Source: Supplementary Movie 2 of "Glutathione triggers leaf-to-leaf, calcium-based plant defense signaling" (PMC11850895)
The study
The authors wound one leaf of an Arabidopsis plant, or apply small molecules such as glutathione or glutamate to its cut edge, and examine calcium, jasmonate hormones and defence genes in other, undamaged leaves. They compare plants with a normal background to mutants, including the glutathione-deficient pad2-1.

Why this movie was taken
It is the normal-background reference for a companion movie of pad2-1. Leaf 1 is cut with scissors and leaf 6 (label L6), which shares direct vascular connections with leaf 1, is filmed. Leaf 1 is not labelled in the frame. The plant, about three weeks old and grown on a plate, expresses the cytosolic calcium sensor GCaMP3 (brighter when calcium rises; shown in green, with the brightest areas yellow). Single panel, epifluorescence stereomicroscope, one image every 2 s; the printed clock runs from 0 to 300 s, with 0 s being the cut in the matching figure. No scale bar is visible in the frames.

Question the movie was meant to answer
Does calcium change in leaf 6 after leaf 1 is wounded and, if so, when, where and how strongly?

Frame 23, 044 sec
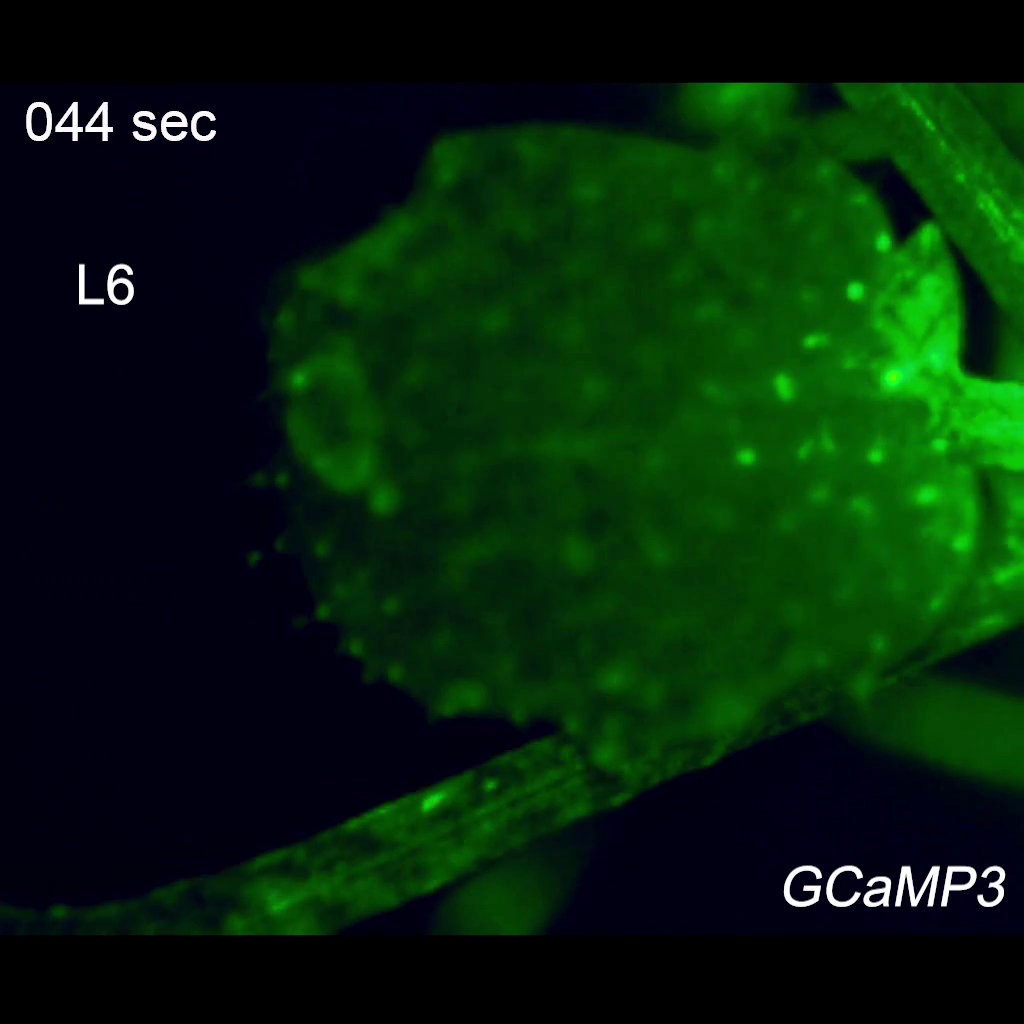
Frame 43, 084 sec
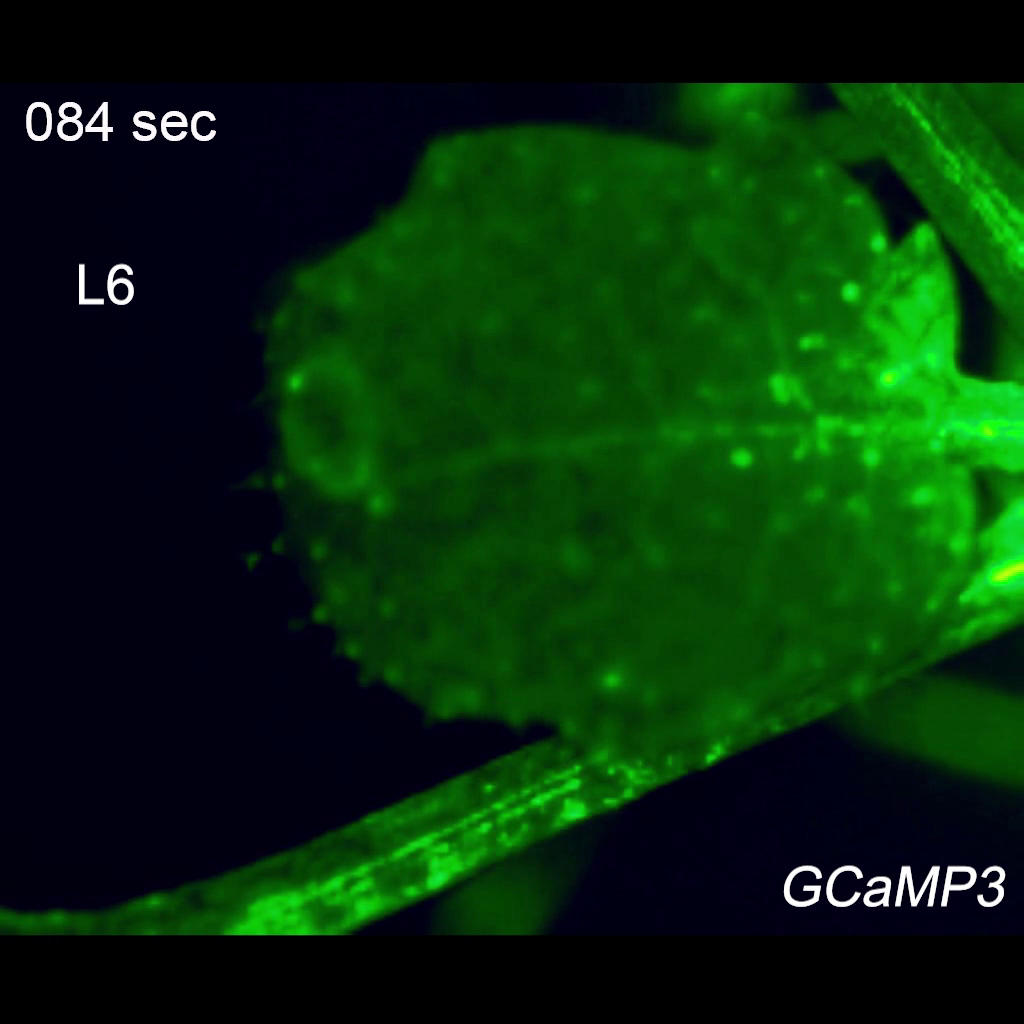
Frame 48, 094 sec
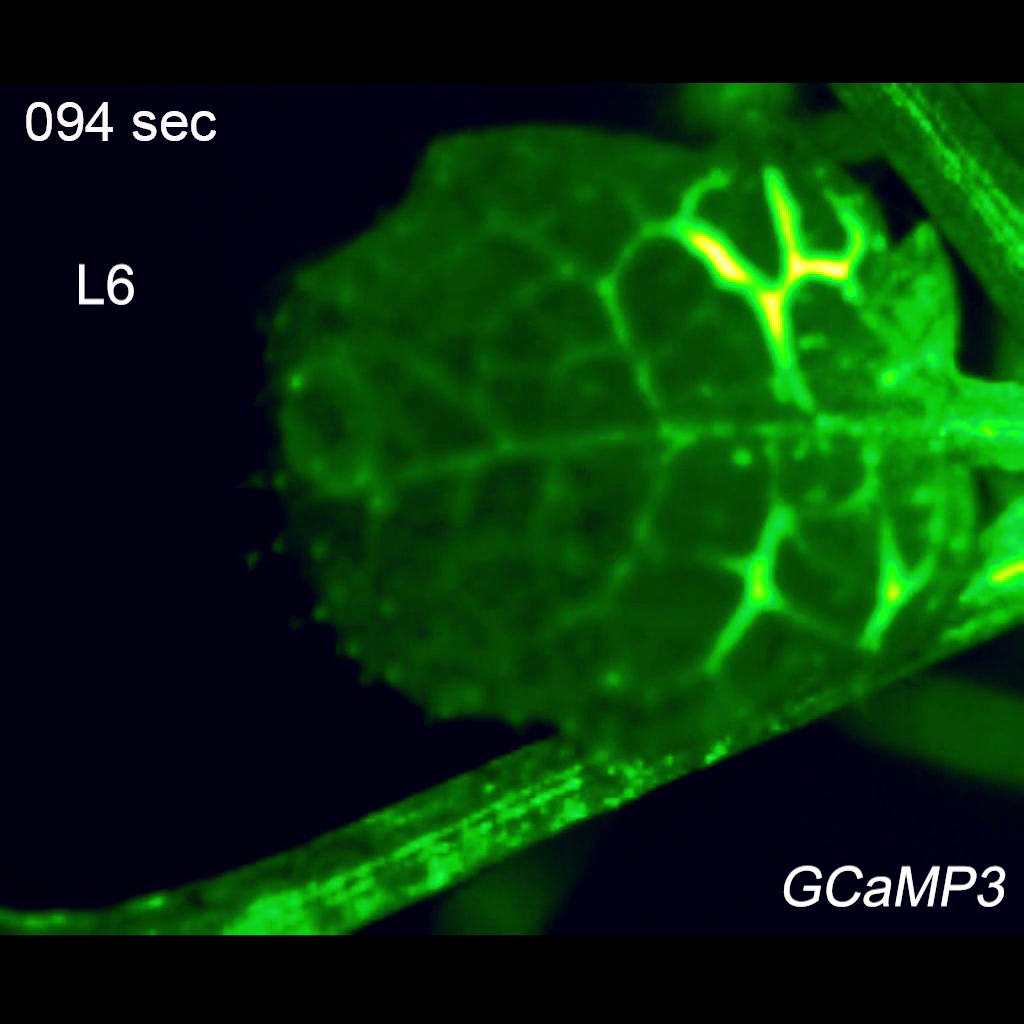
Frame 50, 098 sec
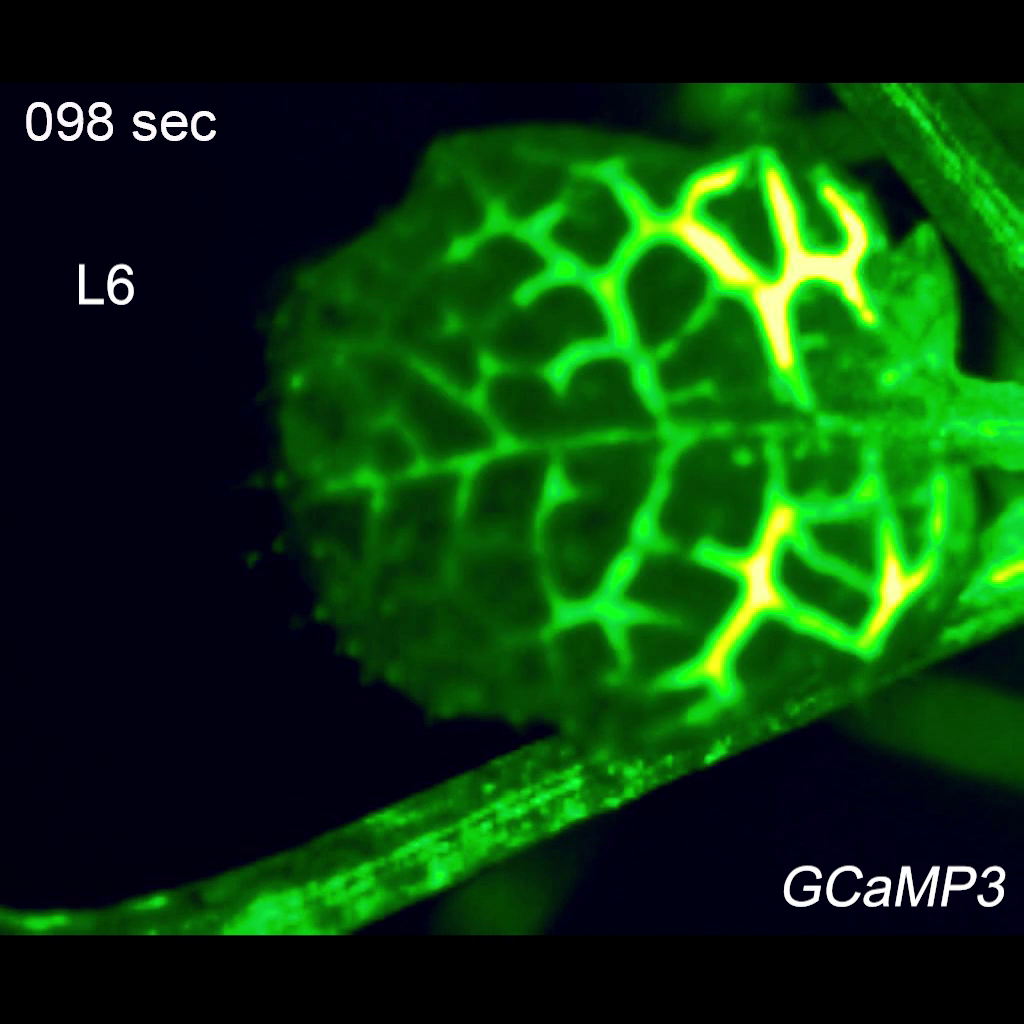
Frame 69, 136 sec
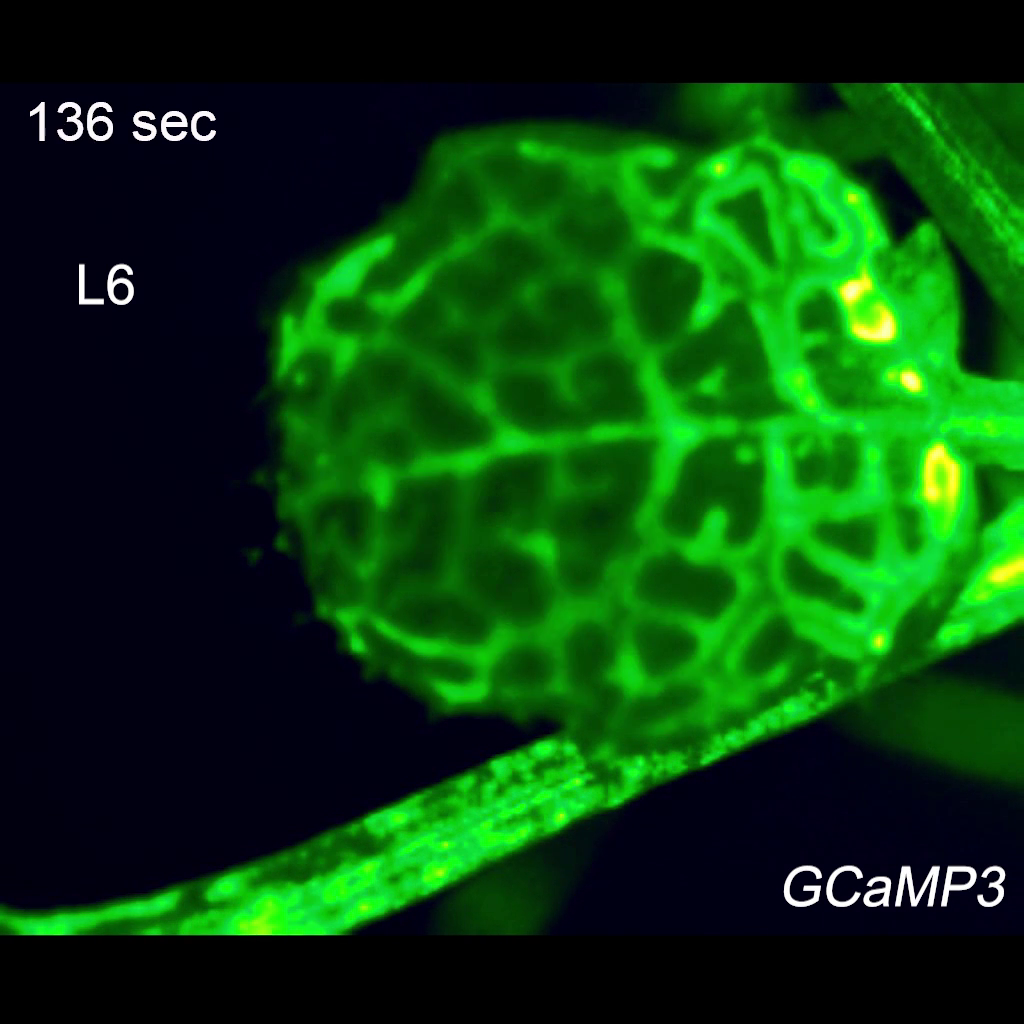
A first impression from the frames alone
A weak pioneer signal travels through the midrib and vein network before a separate, much stronger rise ignites in side veins. Seen: a thin, weak midrib line nears the tip by 84 s, before side veins are strong. At 94 s distal loops are faintly marked while basal side veins are already intense, and mid-blade veins rise steeply by 96-98 s. The strongest early signal sits partway along basal side veins and at forks, not at their midrib junctions. Inference: two events may be superimposed, a fast low-amplitude cue (pressure, electrical or early ligand) and a thresholded local influx whose ignition sites depend on channel density, xylem-phloem geometry or local unloading. Midrib thickness could hide part of its signal, so the contrast is not conclusive.

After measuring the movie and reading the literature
Faint vein calcium rise precedes the strong wave
In this leaf, after a neighbouring leaf is cut, a faint calcium rise runs along the midrib about ten seconds before a much stronger rise, which starts in the two measured basal side veins away from the midrib; whether these are two signals or one is not settled.

What fails first. The idea of two events in the veins is not general. A two-step trace is preferred at 44 of 65 points in this leaf but at 19 of 65 in the second wild-type wounding leaf, no more than the 15-30% that single rises gave in simulation with a compressing colour scale. Opposite travel of the two stages in one vein is clear in 1 of 8 wild-type veins.

What is seen. In this leaf calcium rises faintly before it rises strongly. The faint stage enters the midrib at clock 68 s, about 28 s after the displacement that probably marks the cut, and reaches the distal midrib at about 84-86 s. Mid-blade side veins show it from about 76-80 s. The strong stage then starts in the basal side veins: at 94 s the outer parts of the upper one stand 240-290 display units up, its midrib junction 88, the mid-midrib 36 and distal loops 20. The first reader's description is right, but this is not midrib against side vein: the midrib makes its own steep rise at 94-100 s.

In both measured basal veins half-peak comes outside first, by 4-7 s. In the upper vein the faint stage had run outward; in the lower it had not. The two mid-blade veins show no reversal.

Controls. Faint lines before the strong rise are visible in both other wounding movies, but in Movie 8 the midrib leads the inner side veins by only 0-4 s and outer-first order is at most weak (0 of 4 clear). In one pad2-1 leaf the lag is longer, the strong stage weaker and half-peak runs outward in 4 of 4 veins. That hints at glutathione, but glutamate alone, added 30 min after cutting, gives the two-step shape (41 of 52) and outer-first half-peak (3 of 3). Applied GSH shows no leading midrib.

Explanation. One vein-borne elicitor front with a dilute edge, plus local ignition above a threshold, fits most of this. It is inferred: no ligand, voltage or pressure was measured, and a smooth front alone did not reproduce the shape except on a compressing colour scale (10 of 40). Two signals remain possible (about 17%), as does display or tissue depth (about 17%). Raw intensities from several leaves are needed.

Print. The source paper states that wounding contains both directions but measures whole leaves. Bellandi et al. separate a vein wave from later spread into tissue. What is new is small: a faint leading stage and within-vein timing, mainly in one leaf.

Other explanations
1. Two separate signals, e.g. pressure, electrical or one ligand, then another (about 17%). For: opposite order of stages in vein U1; two-step preference in this leaf (44/65). In the one pad2-1 leaf the faint stage is present, its lag to half-peak is longer (16-23 s vs 9-13 s), the strong stage is weaker and half-peak runs outward in 4 of 4 veins. Against: Glu alone reproduces the shape and reversed order; Movie 8 does not favour two steps (19/65) and shows no clear reversal (0/4); pad2-1 may simply be a weaker version of one signal. The tests needed (surface potential, pressure, apoplastic ligand sensor, glr mutants at vein scale after wounding) cannot be run on these files.

2. Display or optics (about 17%, raised after). For: a compressing colour scale makes 15-30% of single rises look two-step; raw data unavailable; a thick midrib may look dim, and half-peak order is sensitive to saturation. Against: 44/65 exceeds that null; slopes differ greatly at similar levels (mid-midrib about 10 s from +10 to +15; U1 left tip +21 to +125 in one frame); mid-blade veins were faintly up before the basal veins ignited at 88 s.

3. Drift or refocus (about 2%): drift <=0.2 px more than 20 s after the movement.

4. One exponential rise (about 2%): growth slows then quickens, clearly at 2 of 10 midrib points.

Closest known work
Nearest: PMC11850895 (source; opened). Same movies; already says wounding contains mid-to-marginal and marginal-to-mid spread. Left as new: the faint leading stage and vein-level timing, and that the strong stage in the Glu movie reaches half-peak outside first in 3 of 3 side veins despite the 'mid-to-marginal' label.
PMC9586480 (Bellandi 2022; passages read): primary vascular wave, then secondary distal wave leaving the veins; bulk flow of amino acids. Their second stage is vein to tissue; here both are inside veins. Salt waves starting at varying places along veins are the nearest analogue of local ignition.
PMC12411437 (CNGC2/4; passages read): normal midrib peak but reduced spread out of veins in mutants; separates arrival from spread, not two stages in one vein.
PMC10828190 (Gao 2023; passages read): xylem glutathione causes depolarisation; no leaf calcium maps in the passages read.
Abstracts/openings only: PMC12054841, PMC5601289, PMC6872641 (threshold triggering by a dispersing xylem chemical, the mechanism I favour). Toyota 2018 did not come up in my search and was not read.

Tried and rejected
Drift and repeated frames checked. Pixel onset maps computed but not used. First GSH baseline overlapped the response, redone; its faint +6 du onsets are still noise. Midrib +60 du timing unreliable, not used. Lag from +8 du to half-peak is not itself proof of two stages: any slow rise gives one. Null and positive-control simulation run: it removed the two-step claim for Movie 8 and raised the display rival. No mm/s: no scale bar in the movie. Movie 8's earlier tip-side glow at about 18-58 s was not pursued and may disturb its baseline.

